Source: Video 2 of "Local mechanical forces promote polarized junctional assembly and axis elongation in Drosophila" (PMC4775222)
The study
The authors film the germband, an epithelial monolayer that lengthens along the head-to-tail (anterior-posterior, AP) axis of the Drosophila embryo as its cells exchange neighbours. Cells meet at transient vertices shared by four or more cells; a vertex is 'resolved' when a new cell-cell contact forms there. They test what actomyosin contractility does in this step, using drugs and lasers.

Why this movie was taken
It compares control and drug-treated embryos. All cells express E-cadherin:GFP (greyscale), which marks cell outlines. Left panel: water-injected control. Centre and right panels: two examples injected with 100 mM Y-27632, an inhibitor of Rho-kinase, a main activator of myosin. White arrows in the first frame probably mark the vertex to follow in each panel (the caption does not say). Spinning-disk confocal, one stack every 10 s; clock in min:s, 00:00 to 02:40. Anterior left, dorsal up. No scale bar seen in the frames supplied.

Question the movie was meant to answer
Does inhibiting Rho-kinase affect whether, how fast and in which direction a new contact forms at a multicellular vertex?

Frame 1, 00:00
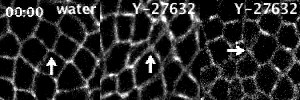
The germband is a single sheet of epithelial cells held together by E-cadherin at adherens junctions, which are coupled to contractile actomyosin. In normal extension, myosin enriched on contacts between anterior and posterior neighbours shrinks them until four or more cells meet at one vertex. A new contact then grows, usually along the AP axis, so that the dorsal and ventral cells become neighbours while the anterior and posterior cells are pushed apart. Many such exchanges lengthen the tissue. Rho-kinase activates myosin by phosphorylating its regulatory light chain, so Y-27632 tests whether contractility is also needed for this second step.

The marked vertices appear to be caught between losing one contact and building the next. In the control, cells anterior, posterior, dorsal and ventral to the marked vertex converge on nearly a point, with no clear new contact. Borders also converge at the marked sites in both treated embryos, though the weak signal in the third makes its exact arrangement less certain. E-cadherin still outlines continuous contacts after the drug, so adhesion has not collapsed. The treated embryos differ in cell shape and cadherin signal, but one frame cannot attribute this to the drug rather than stage, region or focal plane. Myosin activity itself is not visible here.

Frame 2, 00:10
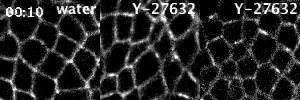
The vertices have not clearly resolved in these first 10 seconds. In the control, the dorsal and ventral cells may just be starting to touch. The corners of the anterior and posterior cells sit slightly apart, joined by a very short E-cadherin bridge lying along the AP axis. A hint of this gap was already present at 00:00, so "nearly a point" may have understated it, but its change since then is too small to count as growth. If it is a nascent contact, it has the orientation that would lengthen the tissue.

In the first treated embryo, the borders still converge at the marked site. In the second, weak cadherin signal leaves the exact arrangement uncertain, but no new contact is evident. Neighbouring cells largely keep their shapes in all three embryos. Contact assembly and the forces that extend it probably need longer than one frame interval to show, so no drug effect can be read yet.

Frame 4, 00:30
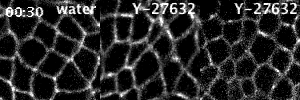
The exchange is still poised at the vertex in all three embryos. In the control, the short E-cadherin bridge between the corners of the anterior and posterior cells persists through 00:30. That makes a small nascent contact between the dorsal and ventral cells a little more plausible, but it has not lengthened steadily, so those cells have gained little, if any, shared border. A new contact needs both adhesion and net force to extend it. The force balance is probably still near zero here, though neither tension nor myosin is visible.

In the first treated embryo, the borders still crowd together at the central junction, and small changes in their shape and cadherin signal reverse between frames. In the second, the anterior and posterior cells stay close together and no new dorsal-ventral contact can be distinguished in the weak signal. Since the control has not clearly resolved either, this shared pause says nothing yet about Rho-kinase.

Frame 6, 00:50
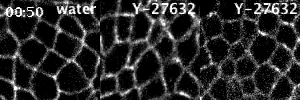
The control's marked exchange is still waiting. The corners of the anterior and posterior cells stay about a fifth of a cell diameter apart through 00:40 and 00:50, hardly more than the thickness of a cadherin-marked border, so the dorsal and ventral cells share at most a stub of contact. Meanwhile the posterior cell's outline expands by about a quarter, the ventral cell shrinks by about a tenth and the anterior cell barely changes. A posterior cell that is relaxing or being stretched would not be expected to pull its corner off the vertex, which fits the lack of growth, though myosin is unseen. Swings of this kind resemble the actomyosin-driven area oscillations known in germband cells (PMC6037471).

In the first treated embryo, the borders still converge on the marked vertex and the cells around it change area little. In the second, the cadherin-rich node draws out along the dorsal-ventral axis, so the small anterior cell and its large posterior neighbour may be starting to share a border. That would be the opposite of an axis-lengthening exchange, but the signal is noisy and it needs to persist.

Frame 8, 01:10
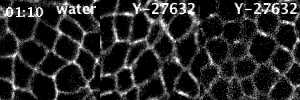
The cells flanking the control's marked vertex now shrink together, and their corners barely begin to part. Since 00:50 the posterior cell has lost about a tenth of its area and the anterior cell slightly less, while the dorsal-ventral contact between them lengthens only marginally by 01:10, still little more than a fifth of a cell diameter. Shrinkage on both sides is what a pull along the AP axis would produce, and the ventral cell is not expanding, so a push from there is less likely. The change is small, and passive compression of the flanking cells is not excluded.

In the first treated embryo, a very short AP-oriented contact between the narrow dorsal cell and the large ventral cell becomes just distinguishable at the marked vertex, so resolution may be starting despite the drug. In the second, the border between the small anterior cell and its posterior neighbour persists and runs dorsal-ventral for about a third of a cell diameter. The small cell's ventral corner slides ventrally along the posterior cell, while a brighter cadherin patch appears on its dorsal border. Here the vertex seems to be resolving in the direction that would not lengthen the axis.

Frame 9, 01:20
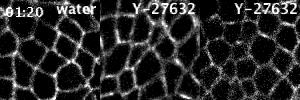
The control's marked vertex resolves along the AP axis: the dorsal and ventral cells now share a contact of about a quarter of a cell diameter, its first clear gain. E-cadherin concentrates at the corners of the anterior and posterior cells, leaving the border between them fainter, so adhesion on the new contact is probably still being assembled. The posterior cell shrinks sharply, by about a seventh in these 10 seconds, while the anterior and ventral cells hold their size. That timing fits a contraction of the posterior cell pulling its corner away, although area alone cannot tell active contraction from compression.

In the first treated embryo, the AP-oriented contact remains very short, about a seventh of a cell diameter. In the second, the dorsal-ventral border between the small anterior cell and the large posterior cell lengthens further, to roughly two fifths of a cell diameter, and is rich in cadherin. The posterior cell is somewhat larger than at the start rather than smaller, so this extension is not accompanied by the posterior shrinkage seen in the control.

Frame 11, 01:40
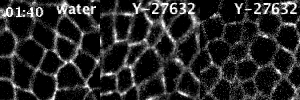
The control's marked contact keeps extending, to about a third of a cell diameter by 01:40, and stays aligned with the AP axis. The dorsal and ventral cells are now clear neighbours. The posterior cell holds its reduced size instead of shrinking further, and the anterior cell re-expands by nearly a tenth, yet the anterior cell's corner is the one that moves away most. Extension therefore does not simply follow the flanking cells' area. Pull along borders, a local pull on the corner or forces from farther away could carry it on, and the slightly shrinking ventral cell again gives no sign of pushing.

In the first treated embryo, the AP-oriented contact has lengthened to about a fifth of a cell diameter while the contact between the anterior and dorsal cells shortens, so neighbours are being exchanged there in the normal direction. In the second, the dorsal-ventral border persists at nearly half a cell diameter, and the small cell's contacts with its dorsal and ventral neighbours have shortened. Inhibiting Rho-kinase has therefore not prevented new contacts here, but one of the two is misoriented.

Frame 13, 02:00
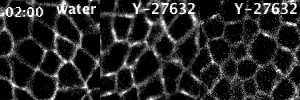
The control's marked contact slows but does not give back its gain: it lengthens only slightly by 01:50 and then holds at a little over a third of a cell diameter at 02:00. The posterior cell reaches its smallest size so far and the anterior cell stays enlarged, while E-cadherin gathers brightly at both ends and remains faint between them. Further posterior shrinkage with so little extension suggests that contraction there is not sufficient by itself, though stable adhesion at the corners could be preserving what was gained. A second, unmarked vertex ventral and posterior to the marked one also opens a little along AP. Its dorsal and anterior cells are the marked vertex's posterior and ventral cells, so the two exchanges may influence each other.

In the first treated embryo, the AP-oriented contact persists at about a fifth of a cell diameter without clear further growth. In the second, the dorsal-ventral border between the small anterior cell and its posterior neighbour also persists, with length differences between frames no larger than the noise. Both treated vertices have thus kept their new contacts, in different orientations.

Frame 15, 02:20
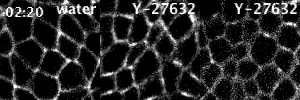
The control's marked contact extends once more, to about two fifths of a cell diameter by 02:20, under different conditions from before. The posterior cell re-expands by about a tenth, the ventral cell by nearly a quarter and the dorsal cell by about a tenth, while the anterior cell shrinks slightly. Posterior shrinkage cannot explain this gain. Expansion of the dorsal and ventral cells could push the corners apart or simply fill the room that opens, and a pull from the anterior side remains possible. Because the contact survives the posterior cell's relaxation, its growth behaves like a ratchet: the cells fluctuate but the gain stays. The unmarked vertex also extends along AP, as its own posterior cell narrows slightly and its ventral cell expands.

In the first treated embryo, the AP-oriented contact is still about a fifth of a cell diameter, with no gain since 02:00. In the second, the dorsal-ventral border reaches about half a cell diameter, while the posterior cell continues to enlarge and the ventral cell gradually shrinks. That contact is as long as the control's or slightly longer, so the clearest difference is direction rather than extent.

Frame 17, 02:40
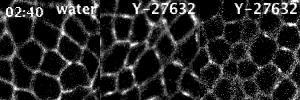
The control's marked contact has settled at about two fifths of a cell diameter, aligned with AP. It changes little at 02:30 and 02:40 even though the posterior cell keeps re-expanding, so the exchange is secure against that fluctuation. The unmarked vertex now makes its clearest gain as its posterior cell shrinks by about a sixth. That again links AP extension to posterior shrinkage, but its anterior and ventral cells are larger than at 02:00, so a push is not excluded.

In the first treated embryo, the AP-oriented contact lengthens slightly to about a quarter of a cell diameter, shorter than the control's but later to start. In the second, the small anterior cell and its posterior neighbour still share a dorsal-ventral border of about two fifths to half a cell diameter, although the dim dorsal cell leaves its dorsal end uncertain.

All three marked vertices have therefore resolved within 02:40, one of the treated ones in the wrong direction for axis elongation. Treated cells also fluctuated in area much less than control cells, by about 2% against 7% around their trends, which fits weakened contractility. These three cases suggest that Rho-kinase helps to orient the new contact, but they do not show slower growth.

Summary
Germband cells exchange neighbours by meeting at shared vertices, then building a contact that normally separates anterior from posterior cells. Adhesion must assemble that contact, and a net force must lengthen and orient it.

At the control's marked vertex, a stub of contact about a fifth of a cell diameter long waits for the first minute. It then extends along AP to more than a third of a cell diameter by 01:50 and about two fifths by 02:20, and it is kept while the posterior cell re-expands. A second, unmarked vertex ventral and posterior to it also opens along AP, haltingly, with its clearest gain between 02:10 and 02:40.

In the first treated embryo, the narrow dorsal cell and large ventral cell gain a short AP contact, just distinguishable by 01:10 and about a quarter of a cell diameter at 02:40. In the second, the vertex opens the other way: the small anterior cell and its large posterior neighbour build a dorsal-ventral border, suspected at 00:50 and about two fifths to half a cell diameter long from 01:40. E-cadherin outlines persist in both.

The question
Whether: yes, a new contact forms at all three marked vertices, so this dose does not abolish resolution. How fast: not answered. Average growth, about 0.1 cell diameters per minute in the control and first treated embryo and somewhat more in the second, shows no slowing, although the first treated contact starts later and ends shorter. Direction: AP in the control and first treated embryo, but dorsal-ventral in the second (compare 00:30, 01:20 and 02:20), which supports a role for Rho-kinase in orienting resolution.

One control and two treated embryos, with weak signal in the last and no myosin marker, cannot establish a frequency or mechanism. In other work, the same drug dose severely disrupted vertex displacement across many cells (PMC6037471), and a review reports that myosin II inhibition blocks extension of new AP contacts (PMC7043108), so absence of slowing here may reflect the small sample. Y-27632 can also inhibit other kinases.

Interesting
1. The misoriented contact grows without shrinkage of its flanking cells: the posterior cell enlarges by about a sixth, while the ventral cell and the dim dorsal cell shrink. Perhaps, once AP pull is lost, dorsal and ventral cells can win. Confidence is moderate for the direction, low for the cause. Test: score orientation at many vertices, then restore contractility only in the anterior and posterior cells.

2. Cell areas fluctuate about 7% around their trends in the control but about 2% in the treated embryos, matching reported loss of area oscillations (PMC6037471). The control's marked contact first lengthens clearly as its posterior cell shrinks, yet keeps its gain when that cell relaxes. Contractile pulses might drive a ratchet. Confidence is moderate for damping, low for the ratchet. Test: record medial myosin, cell areas and contact length together, then block single pulses optogenetically.

3. The control's two resolving vertices share two cells: the marked vertex's posterior and ventral cells are the other's dorsal and anterior cells. The ventral cell shrinks until about 01:50, then re-expands while the unmarked contact extends most. The sharing is clear; mechanical coupling is a guess. Test: inhibit contractility in one shared cell and measure both contacts.

